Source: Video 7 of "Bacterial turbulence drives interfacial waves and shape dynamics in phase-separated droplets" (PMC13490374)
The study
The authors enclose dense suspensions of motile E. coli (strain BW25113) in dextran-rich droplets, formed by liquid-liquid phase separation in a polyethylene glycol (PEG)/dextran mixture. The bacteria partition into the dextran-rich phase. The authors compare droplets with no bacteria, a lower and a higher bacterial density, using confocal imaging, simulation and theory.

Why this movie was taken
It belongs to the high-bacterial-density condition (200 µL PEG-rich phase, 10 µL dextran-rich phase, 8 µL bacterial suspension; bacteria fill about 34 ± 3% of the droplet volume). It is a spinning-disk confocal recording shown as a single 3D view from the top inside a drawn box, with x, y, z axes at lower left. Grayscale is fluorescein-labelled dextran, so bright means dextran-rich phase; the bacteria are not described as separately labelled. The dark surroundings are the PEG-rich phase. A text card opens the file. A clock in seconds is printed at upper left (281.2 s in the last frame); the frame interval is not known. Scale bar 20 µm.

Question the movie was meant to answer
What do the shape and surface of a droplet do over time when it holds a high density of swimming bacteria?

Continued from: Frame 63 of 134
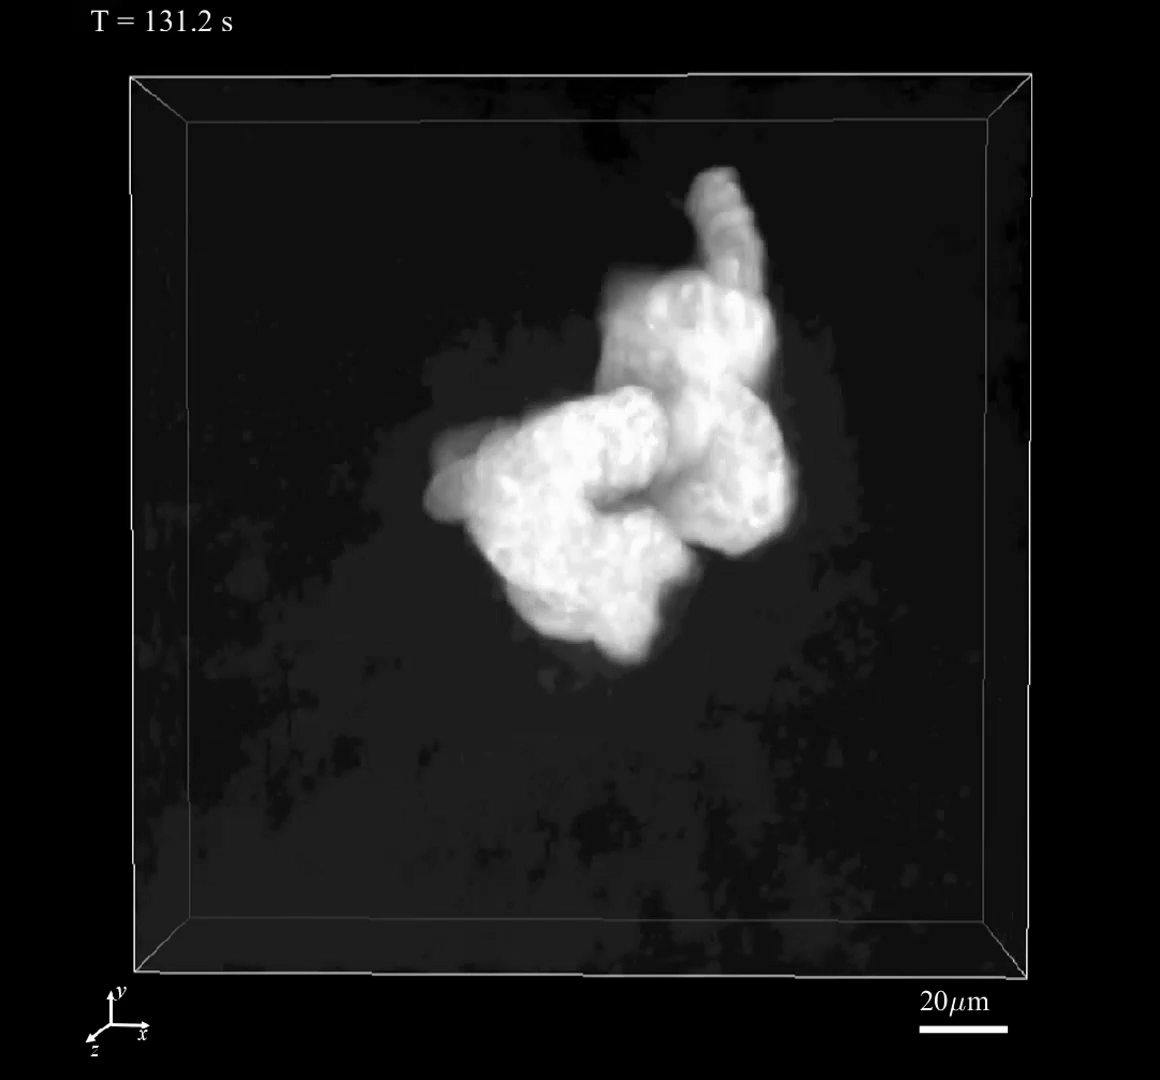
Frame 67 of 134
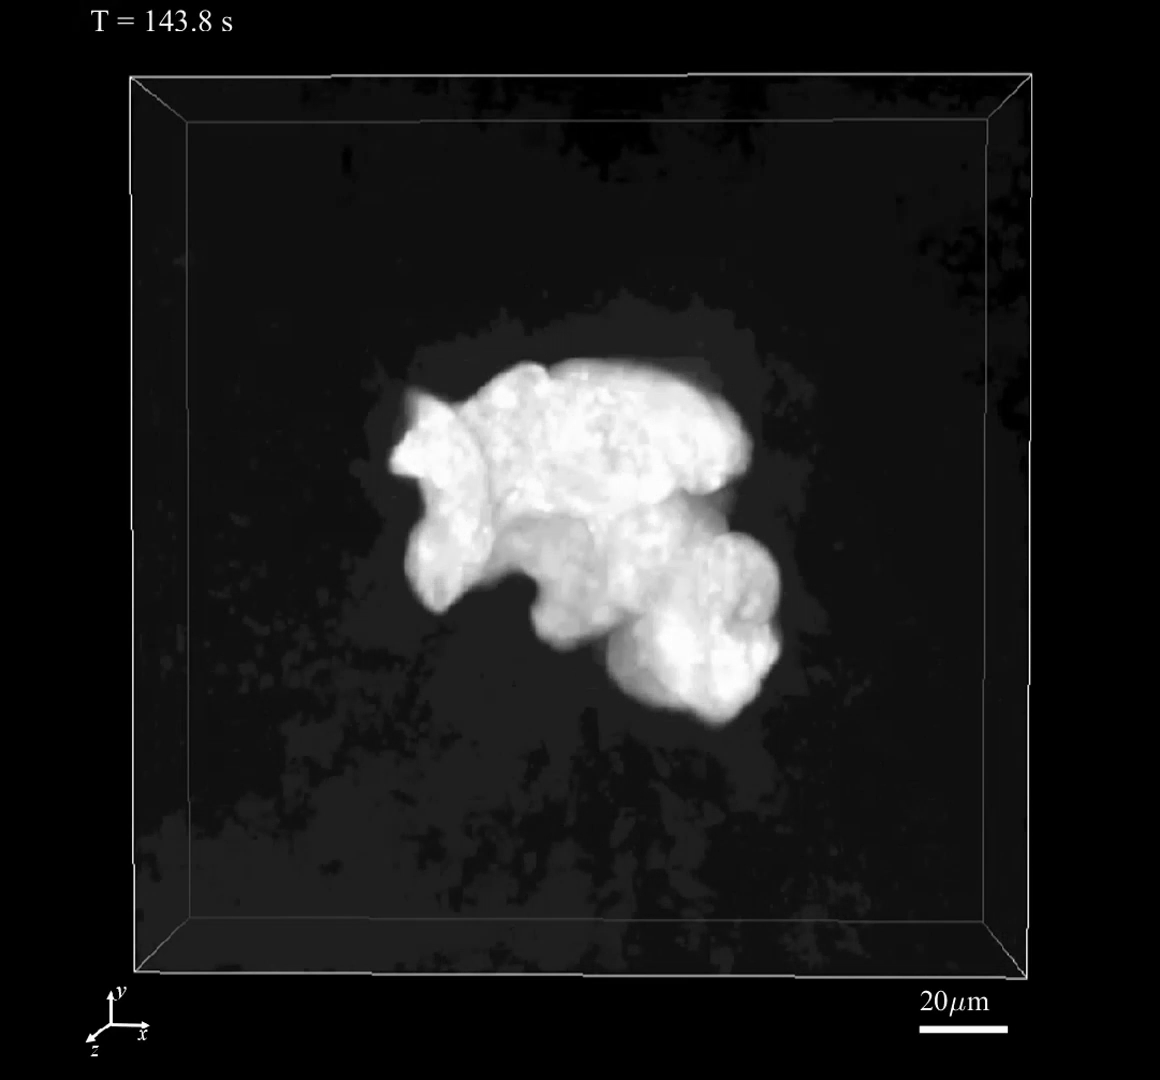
The bacteria have reorganised the whole droplet twice in about 12 s, so their collective flows apparently lose one pattern and build another within roughly 6 s. By 137.5 s the finger was no longer distinct and the body had opened into a V. One arm was a trunk about 90 µm long, while the other flared at its tip, as might happen if groups of swimmers diverged there. The C-shaped notch vanished with this opening, which supports its being a fold.

By 143.8 s the V had given way to a broad, smooth cap over dimmer, probably deeper lobes, spanning about 90 µm. Tension may have smoothed the cap where local pushing was weak, or the cells beneath it may be flowing along the surface.

A strap about 50 µm long lies against the cap along a visible seam. The two surfaces may be touching without having fused, or simply overlap in depth. The dark bay beneath opens to the PEG-rich phase, so it is not an enclosed hole. No piece has clearly separated.

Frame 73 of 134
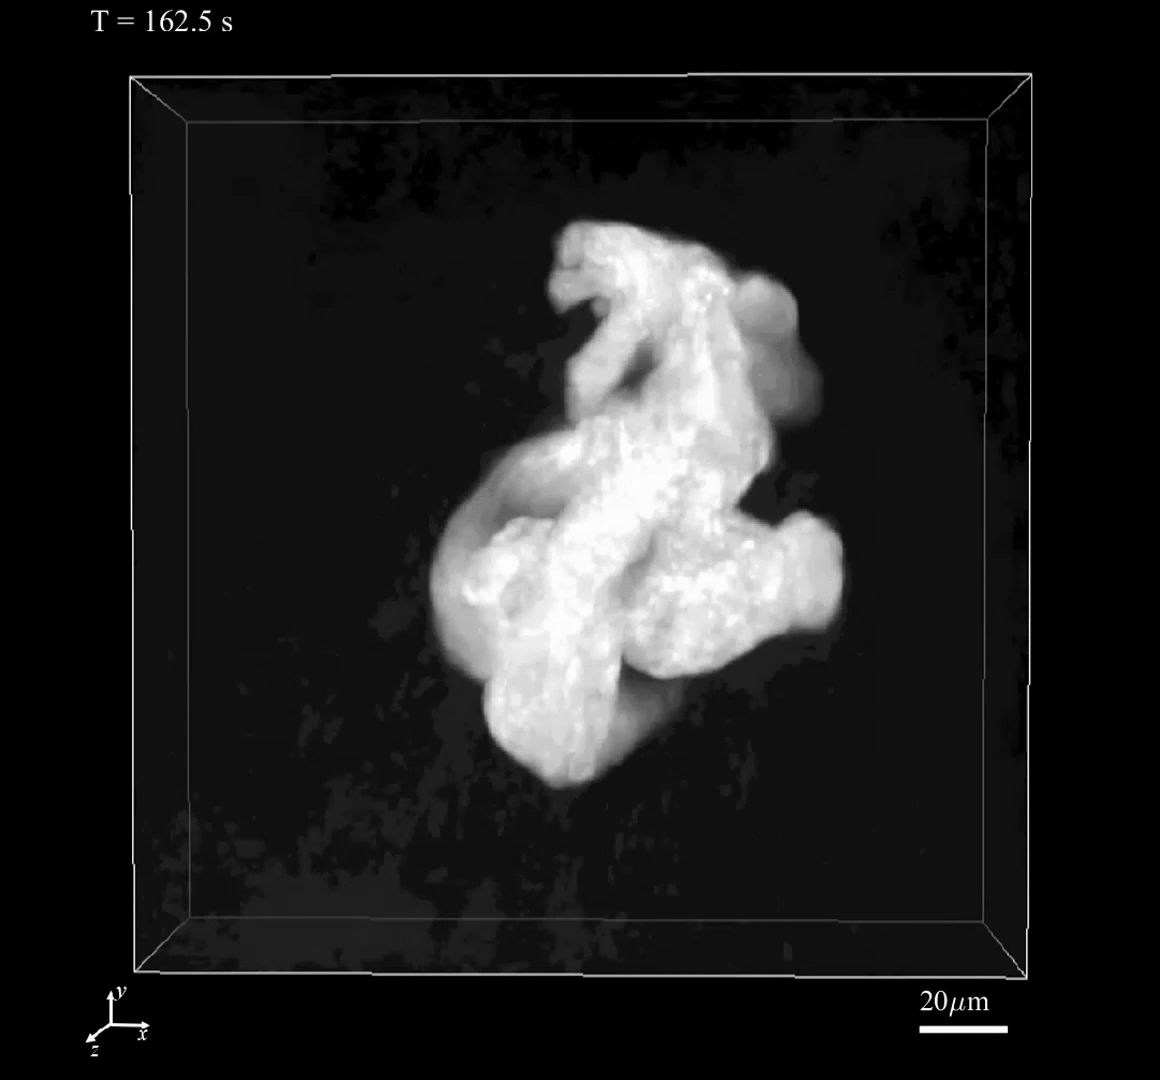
The bacteria took the droplet from its most compact shape in some time to one of its most branched within about 6 s, so compact stages still hold active swimmers. By 150.0 s the strap and its seam were gone and a tapered arm stuck out in their place; fusion or rotation in depth could each explain this. By 156.2 s the arm had been drawn in, leaving two broad lobes about 85 by 65 µm with a cleft. Tension probably helped while pushing was poorly coordinated, though some volume may have turned in depth.

The droplet then doubled its shorter span to about 130 µm. Both ends moved outward by roughly 30 µm, about 5 µm/s each, as expected if aligned pushers drove flow both ways along the trunk.

A thin strut now bridges the upper trunk and body around a dark gap: a good candidate handle, though its floor is not fully dark. The larger loop below has a dextran floor, so it is probably a fold.

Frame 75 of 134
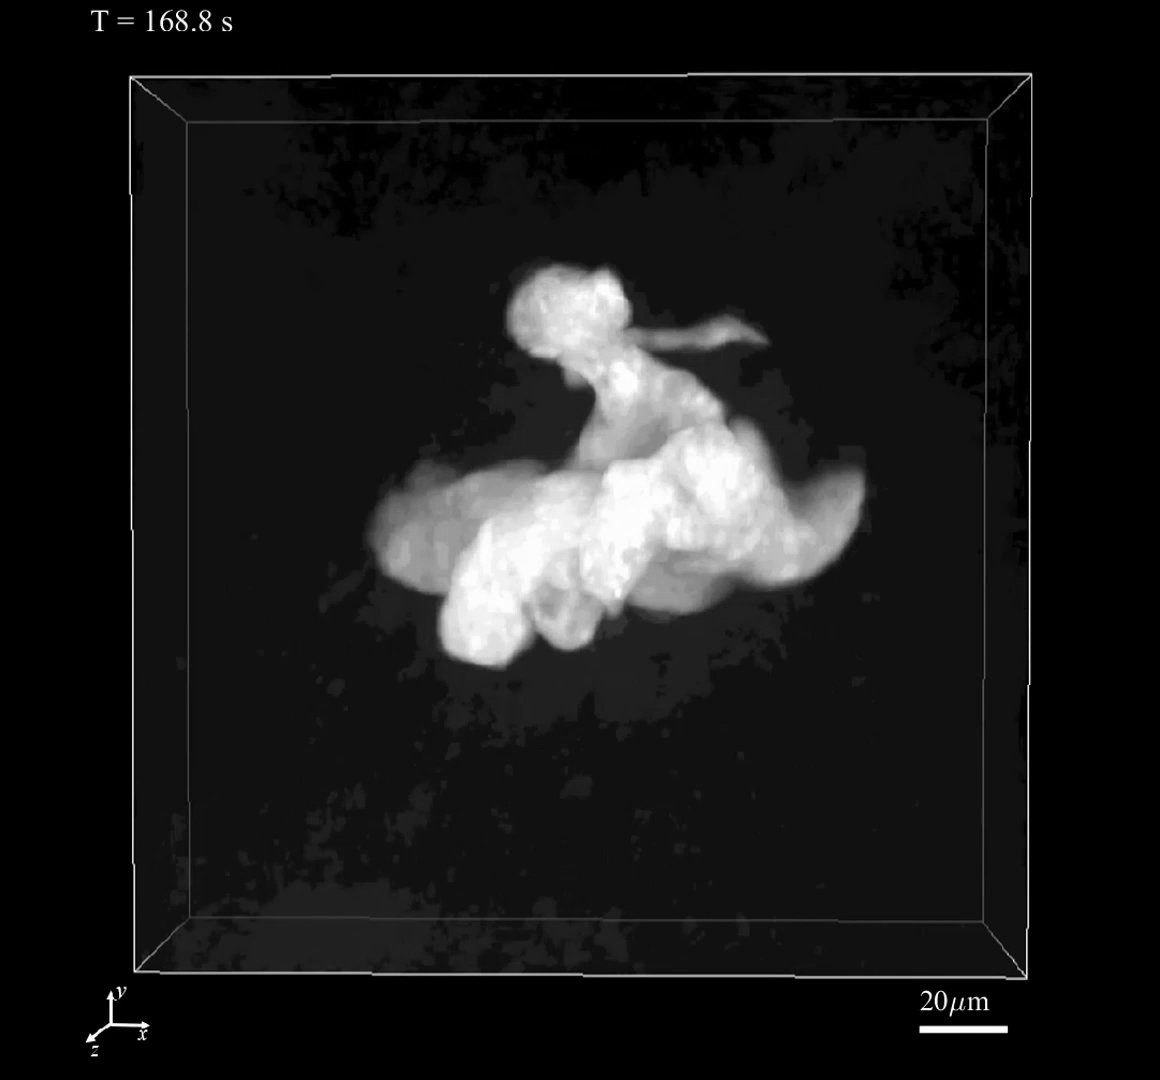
The bacteria have turned the droplet's main extension by roughly a right angle again, leaving a rounded head joined to the rest by a neck. The lower end withdrew by about 27 µm, over 4 µm/s, and the body now spreads about 110 µm crosswise as blunt, overlapping lobes. Groups of pushers probably lost their shared axis along the trunk and regrouped across it, though part of the trunk may have tipped in depth.

Above, the head is about 28 µm wide and its neck about 12 to 15 µm, still many cells across. Tension may be rounding the head while flow drains or stretches the neck, but one image cannot show whether the neck is narrowing, and the head remains attached.

Beside the neck, a thread about 30 µm long and 4 µm wide tapers to a point. It lies where a dim side lobe was, so it may be that lobe's drawn-out remnant, or a tube pushed out by a few swimmers; its slight swelling might hold cells.

The candidate handle's strut and the larger loop are gone. Rupture, filling or unfolding could each explain this, so a true hole remains unproven.

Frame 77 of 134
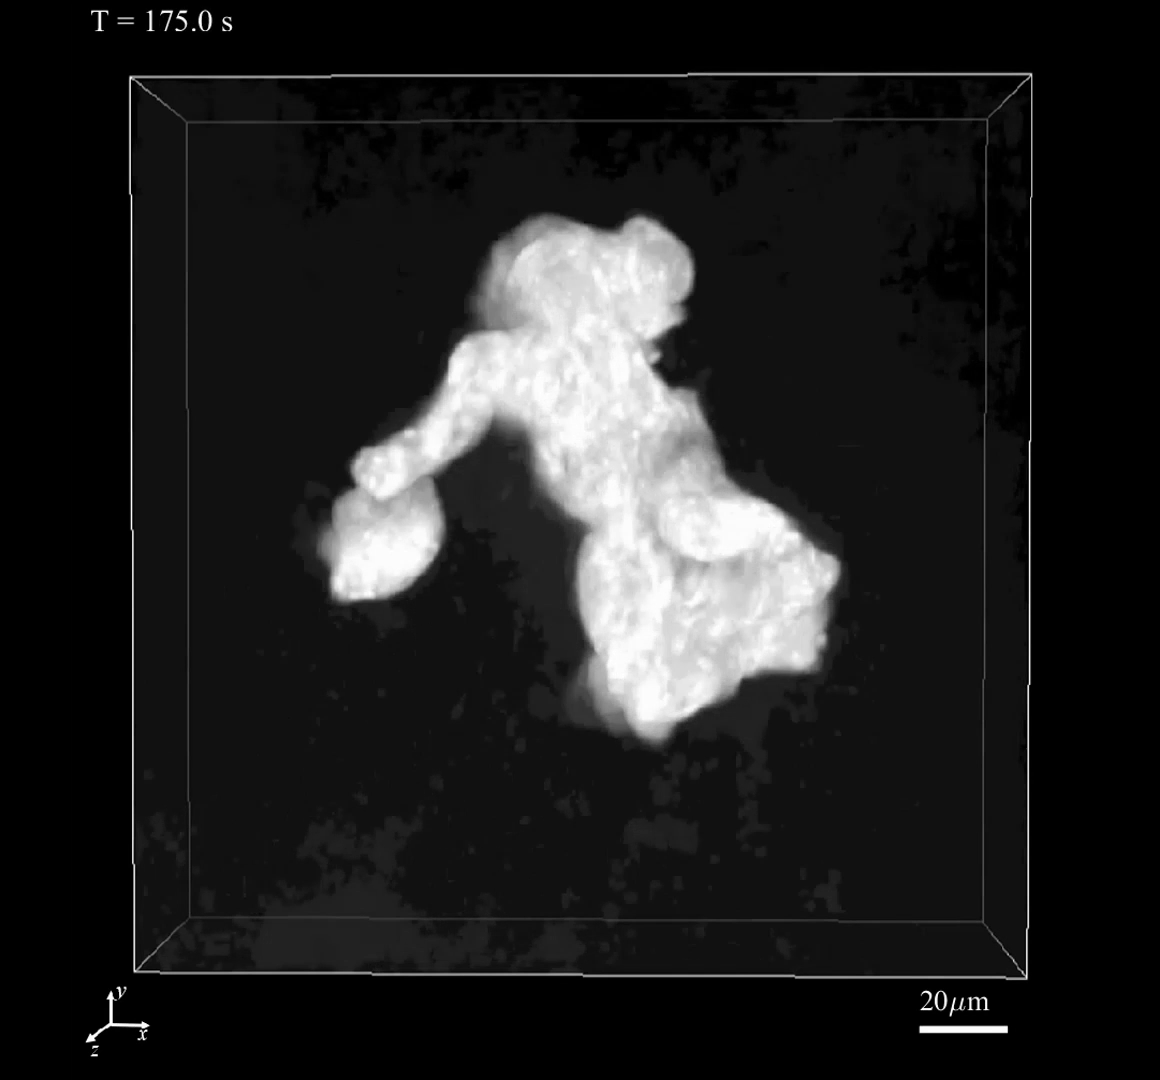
The bacteria have thickened the neck below the head, about 12 to 15 µm wide before, into a trunk roughly 30 µm across, so the head did not pinch off. Dextran and cells probably surged into the neck faster than tension could close it, although neighbouring lobes may also have folded against it. The body's upper and lower limits moved outward by about 11 and 17 µm, as expected if aligned pushers drove flow both ways along the trunk. The dextran grain does not report that alignment: it lies about 40° away from the trunk's axis, in the same image direction as in earlier shapes.

The crosswise spread has broken up. A rounded lobe about 25 µm wide lies some 30 µm from the lower body, near where side lobes were. A blunt arm about 12 µm wide reaches over it from the trunk, and the lobe is dimmer beneath the tip, so the arm may bend down into it, or a detached lobe may only be overlapped.

The thin thread is gone, either reabsorbed or broken. The bay beside the trunk is open, so it is not a hole.

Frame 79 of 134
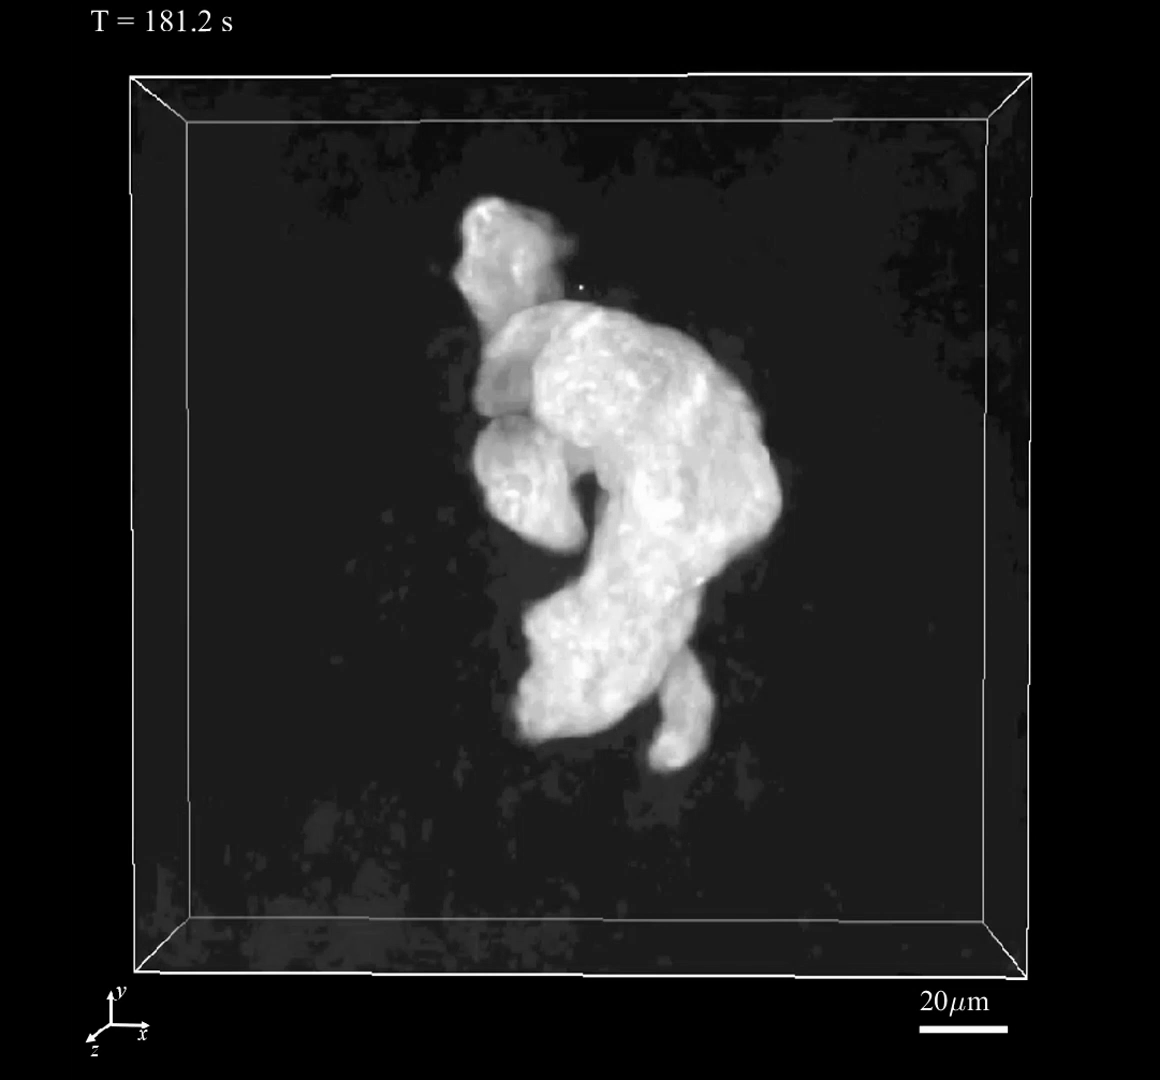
The bacteria have bent the trunk into an arch, the kind of shape that aligned pushers would be expected to produce. In other extensile active fluids, thrust along a shared axis amplifies small curves, so a straight column buckles sideways; that is a possible cause here, although neither cell alignment nor flow is visible and unseen motion in depth could contribute.

The droplet also narrowed from about 117 to 75 µm across while staying roughly 120 to 130 µm long. The blunt arm is no longer distinct, and a curved lobe of similar size to the outlying one now lies close to the trunk. If it is the same lobe, it moved inward about 35 µm, or 5 to 6 µm/s, which would favour a tether in depth over a detached piece.

Dim dextran joins this lobe to the arch, while the dark slit beside its tip still opens below. Fusion of the tip with the trunk would make a handle, but none is closed yet. A head and a finger about 10 µm wide emerge from beneath the main body, apparently still attached.

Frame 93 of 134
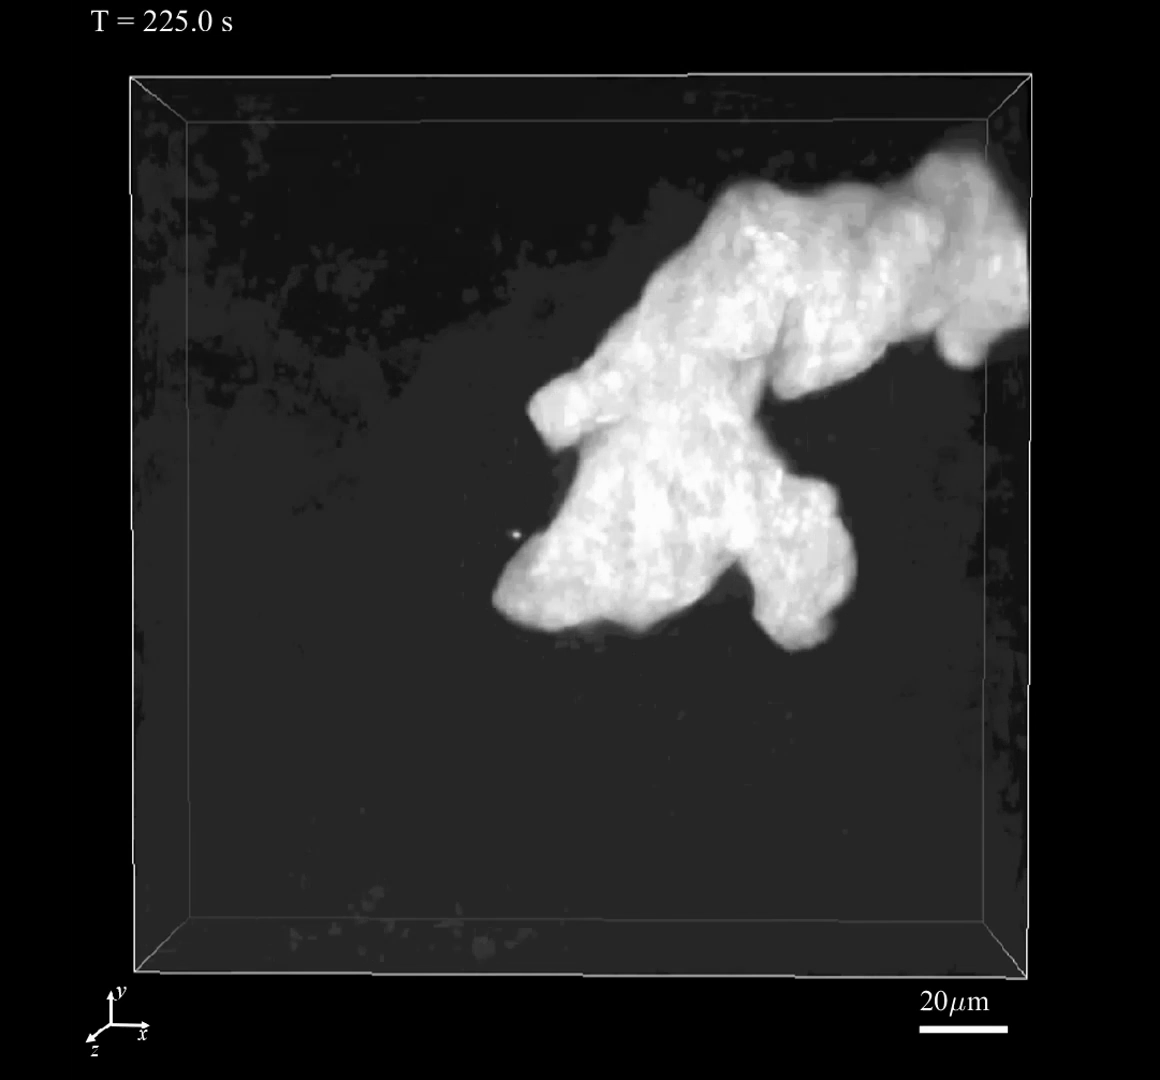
The bacteria have stretched the droplet to at least 150 µm, rivalling its longest earlier span of about 153 µm at 6.2 s, with its leading end now cut off by the edge of the imaged volume. The arch did not close into a handle. By 187.5 s it had given way to rounded lobes around a waist roughly 15 µm wide, and 6 s later the body was a thick column, so dextran and cells probably refilled the waist or lobes folded over it. The column then split into arms and shortened to a notched mass about 90 µm across.

Between 218.8 and 225.0 s the leading end advanced at least 40 µm, over 6 µm/s. Aligned pushers probably drove this, but dim, deeper lobes had lain there just before, so unfolding contributed. Fusion with a droplet outside the view is also possible, since the projected body grew markedly.

The base splays into separate lobes, as diverging swimmer groups might produce, but the dextran grain does not fan out with it and so gives no evidence of flow. No lasting hole or clear break-off is visible.

